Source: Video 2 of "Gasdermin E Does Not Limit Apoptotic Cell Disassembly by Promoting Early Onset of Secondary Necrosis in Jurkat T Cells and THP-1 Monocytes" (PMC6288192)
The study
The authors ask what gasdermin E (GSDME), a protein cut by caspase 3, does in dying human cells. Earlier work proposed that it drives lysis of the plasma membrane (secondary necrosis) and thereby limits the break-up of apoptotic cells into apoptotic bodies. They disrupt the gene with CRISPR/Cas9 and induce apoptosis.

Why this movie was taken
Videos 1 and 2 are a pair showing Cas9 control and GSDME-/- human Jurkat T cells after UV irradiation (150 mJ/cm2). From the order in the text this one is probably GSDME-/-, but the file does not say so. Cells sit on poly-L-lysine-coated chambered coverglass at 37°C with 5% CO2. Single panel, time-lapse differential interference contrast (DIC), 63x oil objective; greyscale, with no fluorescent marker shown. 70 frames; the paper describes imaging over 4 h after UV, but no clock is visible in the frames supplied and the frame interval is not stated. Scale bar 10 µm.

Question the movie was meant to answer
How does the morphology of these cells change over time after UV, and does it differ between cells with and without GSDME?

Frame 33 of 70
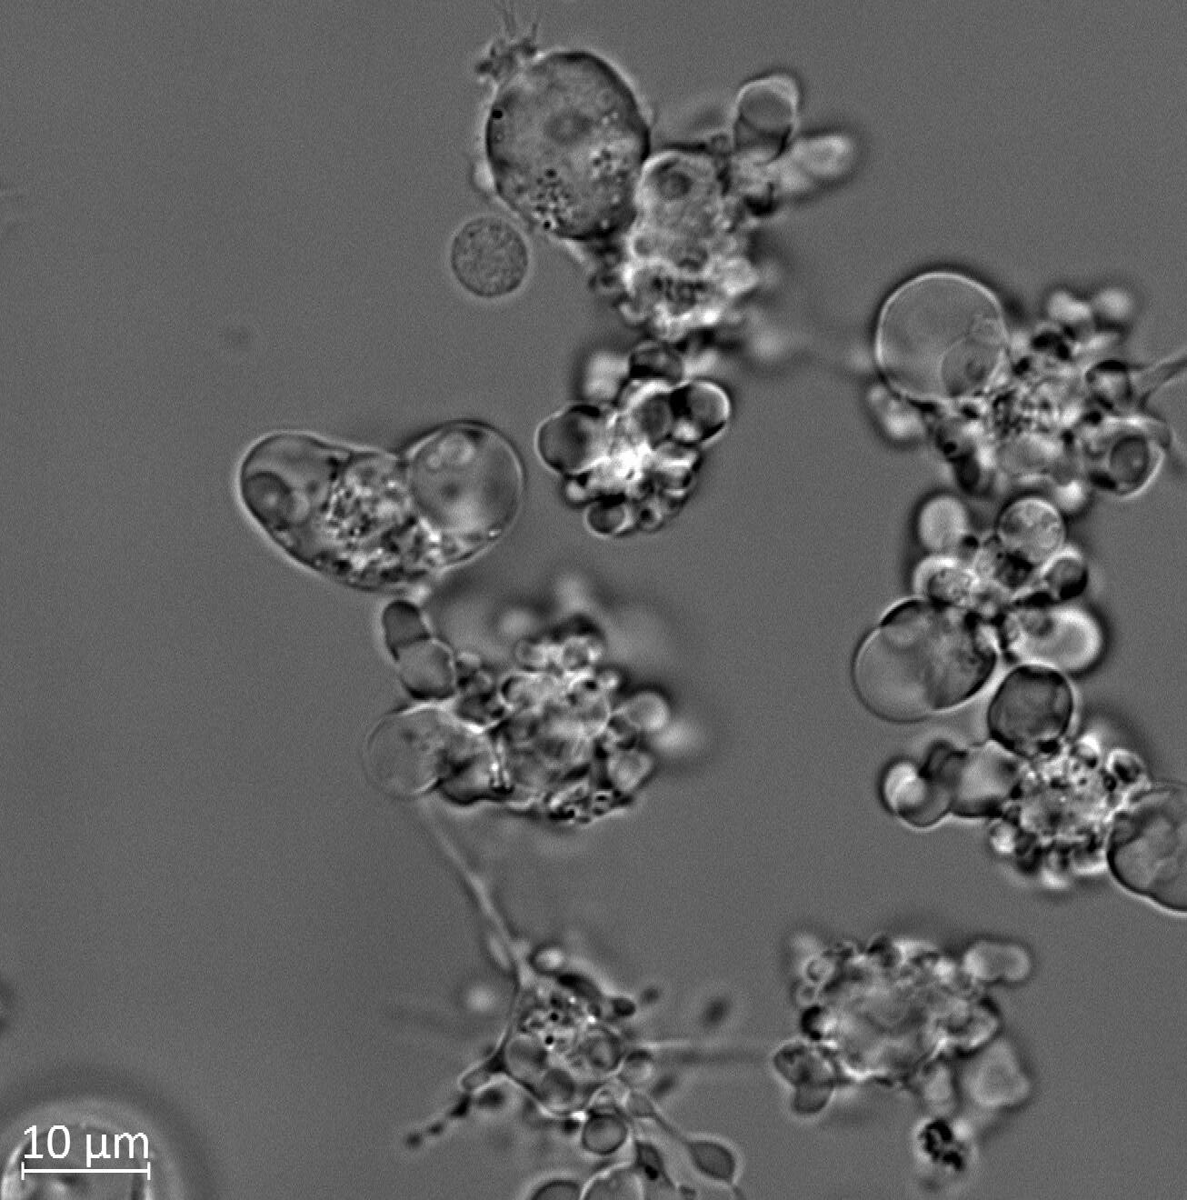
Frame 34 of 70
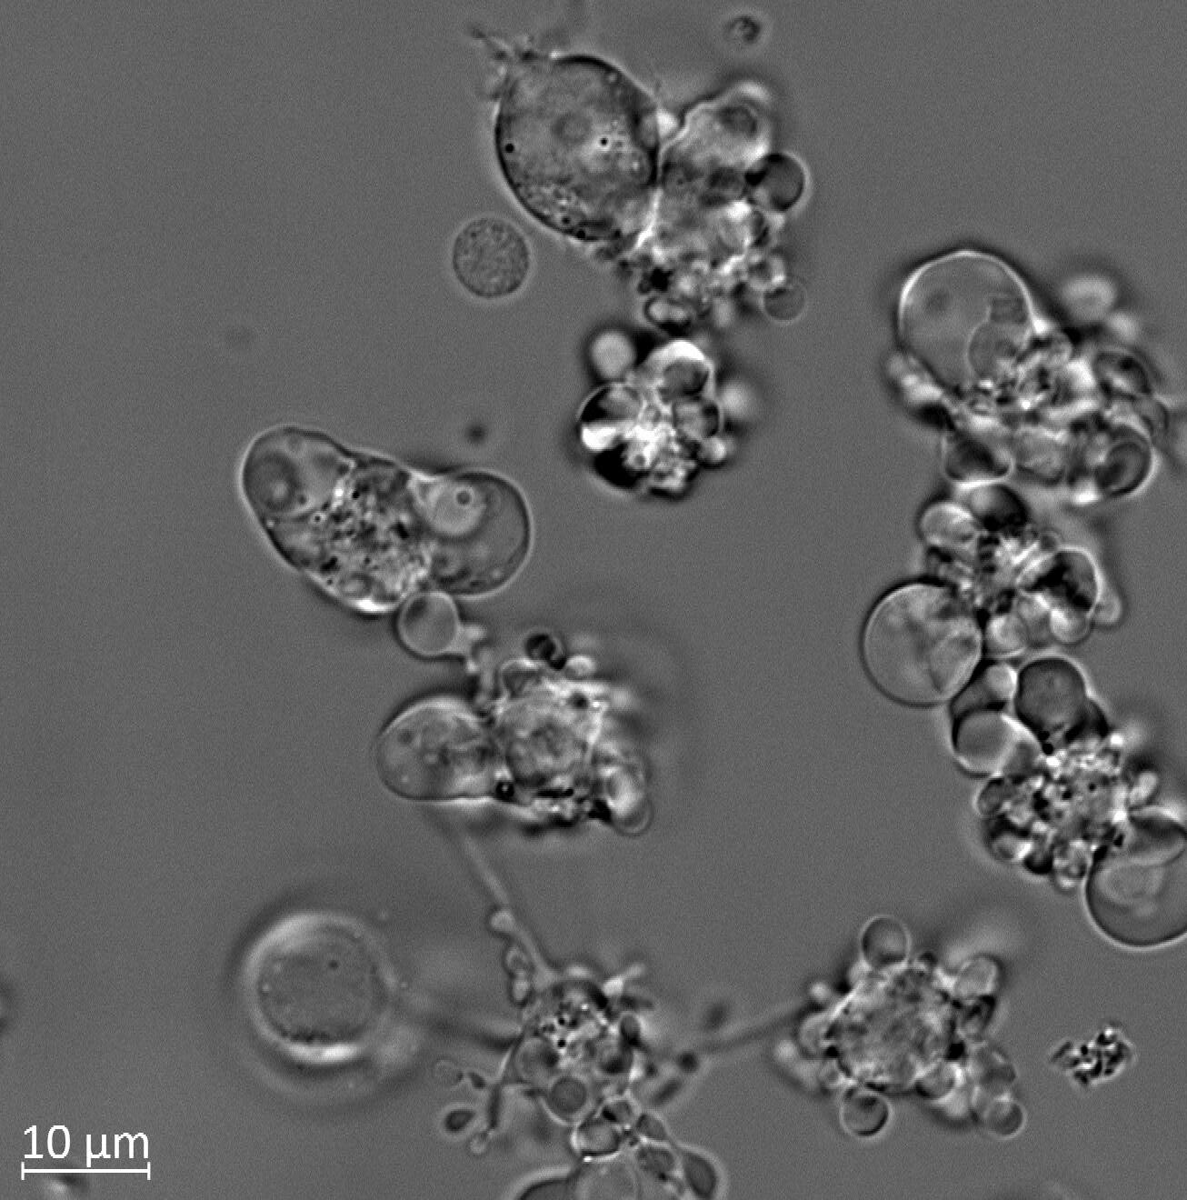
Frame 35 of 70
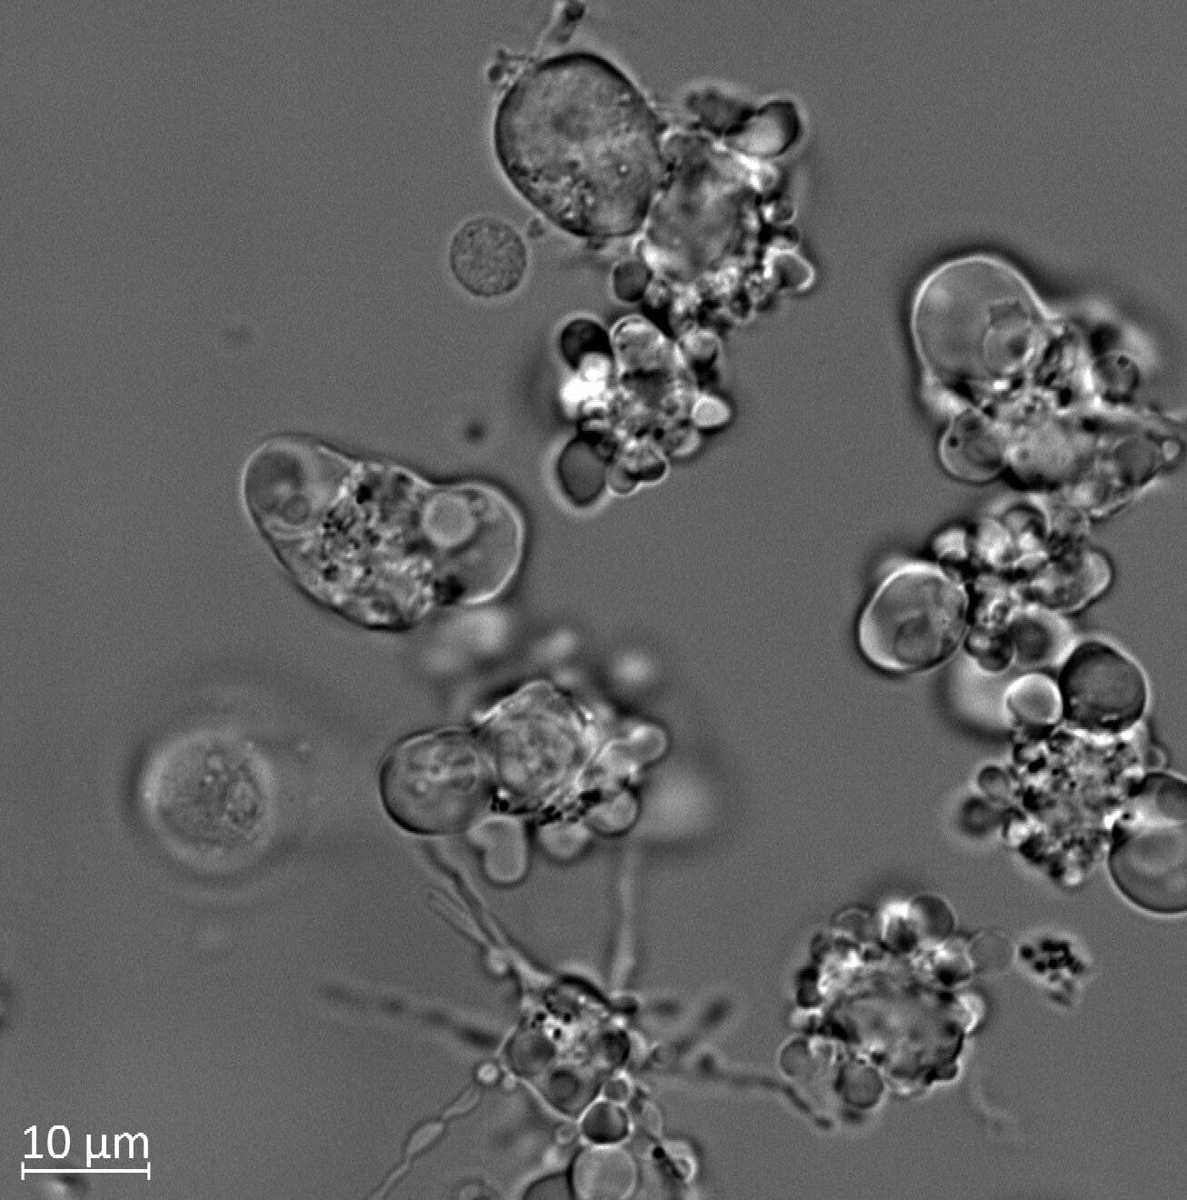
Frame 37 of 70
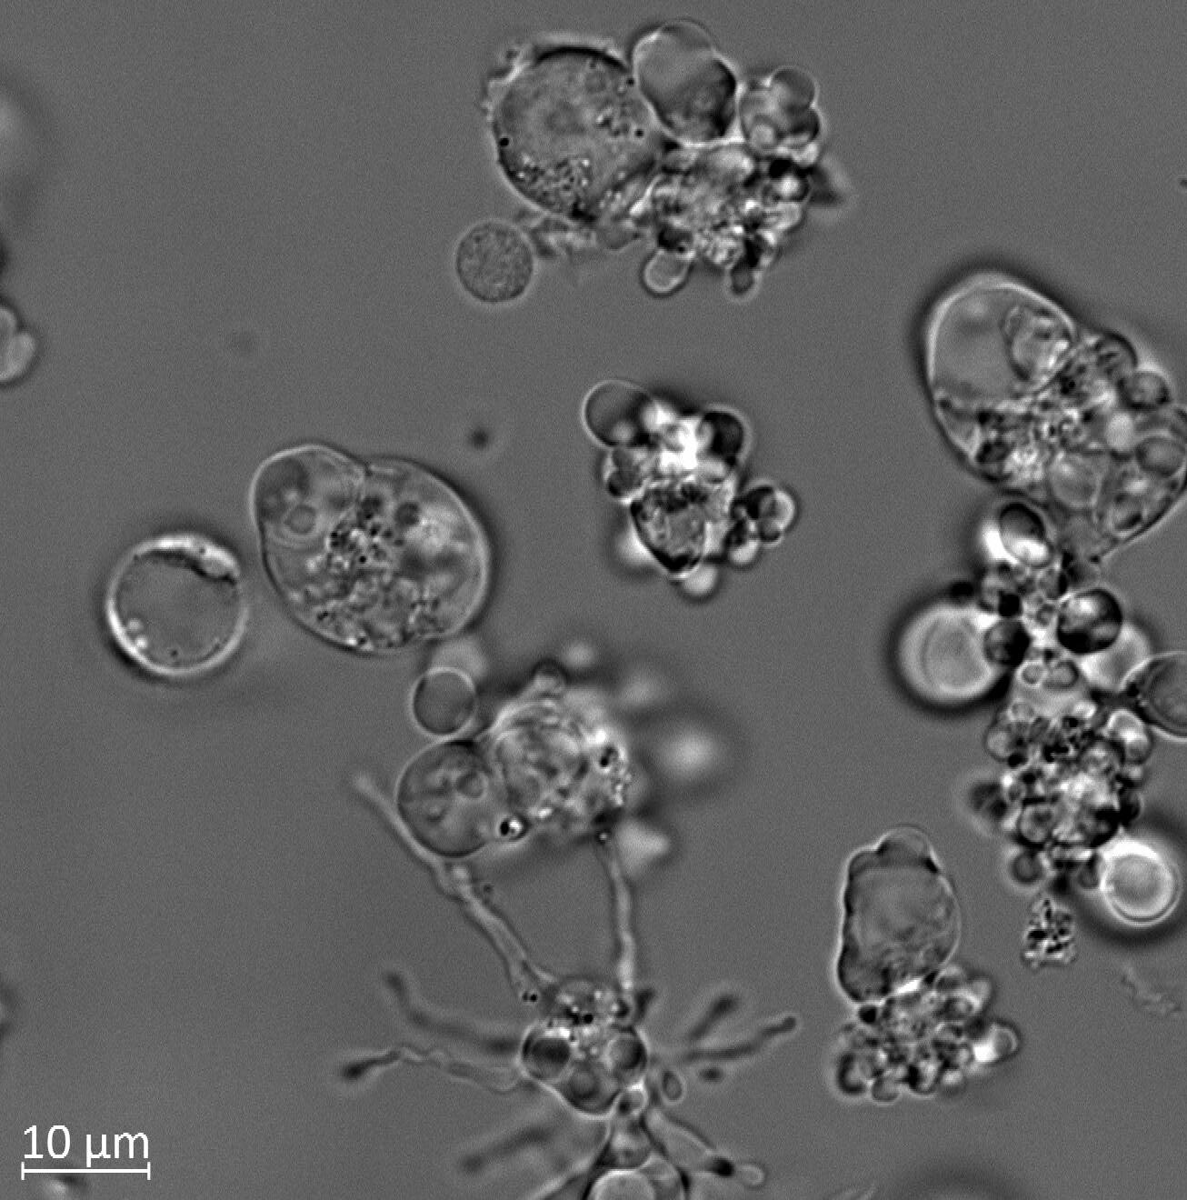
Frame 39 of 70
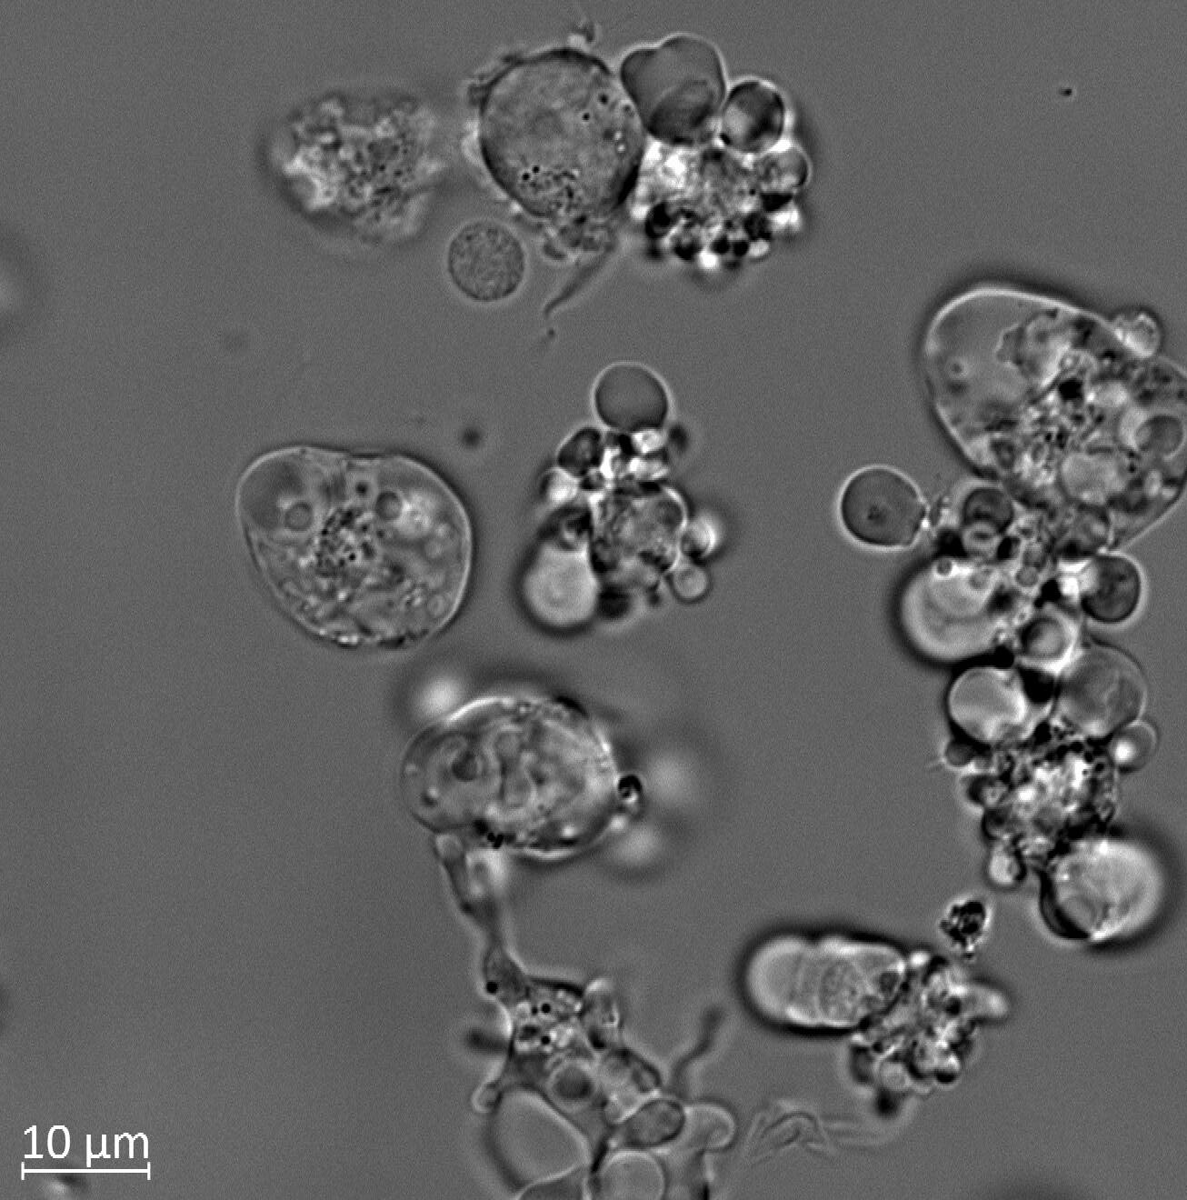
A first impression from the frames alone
Fragmentation is undone and final cell sizes roughly follow starting sizes. Each tracked cell contracts into a small core with lobes, then gathers into one body. The large top stacked cell ends large (about 18-19 µm early) and the small upper central cell ends small (about 14 µm both times). The left-hand cell is about 16 µm early and late; the lower central cell goes only from 16 to 17.5-18 µm. Unlimited swelling or heavy shedding should blur this match. Inference: most membrane and lobes stay connected, and the end sphere may be limited by each cell's own membrane or by osmotic balance. Apoptotic lobing may then be a long reversible state rather than commitment to bodies.

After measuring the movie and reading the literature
Lobed dying cells re-round near starting size
After breaking into a cluster of lobes, most UV-killed T cells gather back into one body, and 9 of the 12 that could be measured ended within about 5% of the diameter they had before, while one ended about 18% smaller.

What could not be tested: there is no leak dye, membrane dye, z-stack or clock, and released bodies were not counted. Size below means 2D diameter.

A Jurkat cell dying after UV first contracts and throws out many lobes, the shape usually read as the step before it falls apart. Here it mostly does not fall apart. From about frame 32 the lobes merge into a common outline, several ending as round compartments inside one body. Nine of ten cells end round or nearly round; the tenth draws in long tethers but is still a teardrop at frame 70.

The size claim holds as a tendency. With the same starting radius for every cell, 7 of 9 cells end within 5% of their early diameter; the others are -5% and +8%. The ratio is 1.015 ± 0.038, r = 0.93, and shuffled pairs fit worse (p = 0.0003). The match weakens with a smaller starting radius (5 of 9; r = 0.77, p = 0.008), chiefly because the largest cell is clipped and out of focus. After rounding, four of five cells followed vary by 0.6 µm or less once fully round; the left cell slowly shrinks, 16.1 to 15.5 µm.

In Video 1, probably the control, 3 of 4 cells gather into one body. Two return within 5%; the third ends at 13.1 µm from 15.9, real loss or compaction. Over both movies that is 9 of 12. Re-rounding is therefore not special to one of the two movies.

What it means: that many lobes stay connected is seen. 'Reversible' is true only of the outline: the interior stays disordered, and one re-rounded Video 1 cell collapses into a granular ghost between frames 69 and 70. Swelling and then rupture fits ordinary secondary necrosis, and swelling is known to activate NINJ1, but rupture was seen in one cell only. Whether solutes, membrane area or something else sets the final size is untested; I lean to solutes because starting cells have spare membrane.

The source paper prints the change without remark: in Fig. 1H three of four knockout clones are lobed at 3 h and round at 4 h, while the control row is still lobed. The text mentions only blebbing. Rebuilding from blebs is reported for surviving cancer stem cells, and ballooning after blebbing for secondary necrosis. What is left is the cell-by-cell size match, for which I found no earlier report in open papers. The deciding test is 3D volume with membrane and leak dyes in both genotypes and in PANX1-null cells, which shed many bodies.

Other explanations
(1) Membrane area limits the sphere: 0.25, untested. For: smooth taut outlines, little size change after rounding in 4 of 5 cells followed. Against: starting cells carry many protrusions, so have spare area, and some lobe membrane appears to end inside. (2) True reversal towards a living cell (blebbishield or anastasis): 0.05. For: one cell draws its tethers back in. Against: no return of normal nucleus, texture or protrusions in any of the 10 cells by frame 70; one Video 1 cell collapses after rounding. (3) Chance or measurement prior: 0.05 for the match. Shuffled pairs rejected under all three priors (p = 0.0003 to 0.008). But 'large stays large' follows from any proportional process; only the ratio near 1 is informative, and its spread depends on the prior. (4) Neighbour fusion or swapped identity in touching cells: 0.05. Left, upper-centre and lower-centre become separate spheres and still change only -2 to -5%, or +4%. (5) GSDME-dependent effect: disfavoured, since re-rounding is in both movies, but which genotype is which is inferred from text order.

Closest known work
Nearest: PMC6288192 (source, opened), Fig. 1H shows re-rounded Jurkat cells with no description or size. PMC5216131 (passages opened): blebbing then ballooning in secondary necrosis, but GSDME/DFNA5-null macrophages do not swell and break into bodies, unlike these cells; no start-end size in passages read. PMC4979437 and PMC4876976 (passages opened): apoptotic blebs fuse to rebuild bladder cancer stem cells, with bulb-tipped filopodia; those cells survive; no size comparison in passages read. PMC10657445 (passages opened): swelling activates NINJ1; NINJ1 contributes to release in secondary necrosis. PMC12401683 (passages opened): same group, NINJ1 and lysis of apoptotic bodies; no re-rounding in passages read. PMC7835517, PMC7723978, PMC8261248 not opened (search summaries only): apoptotic shrinkage and necrotic swelling. What is left as new: the cell-by-cell match of starting and final diameter (9 of 12), not the re-rounding.

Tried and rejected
Per-cell radii guessed by eye were replaced with a common radius to remove bias. Texture-mask areas merge neighbours and include protrusions and halo; not used for single cells. Priors of 14 and 15.5 µm fail on the largest cell, but are reported. Volume in the lobed stage not estimated: lobes lie in several focal planes. Lower-right main cell and upper-right Video 1 cell left out of the size match because they are not one round body. Released bodies not counted: many drift through or lie out of focus. Video 1 scale from its own bar (70 px = 5 µm).

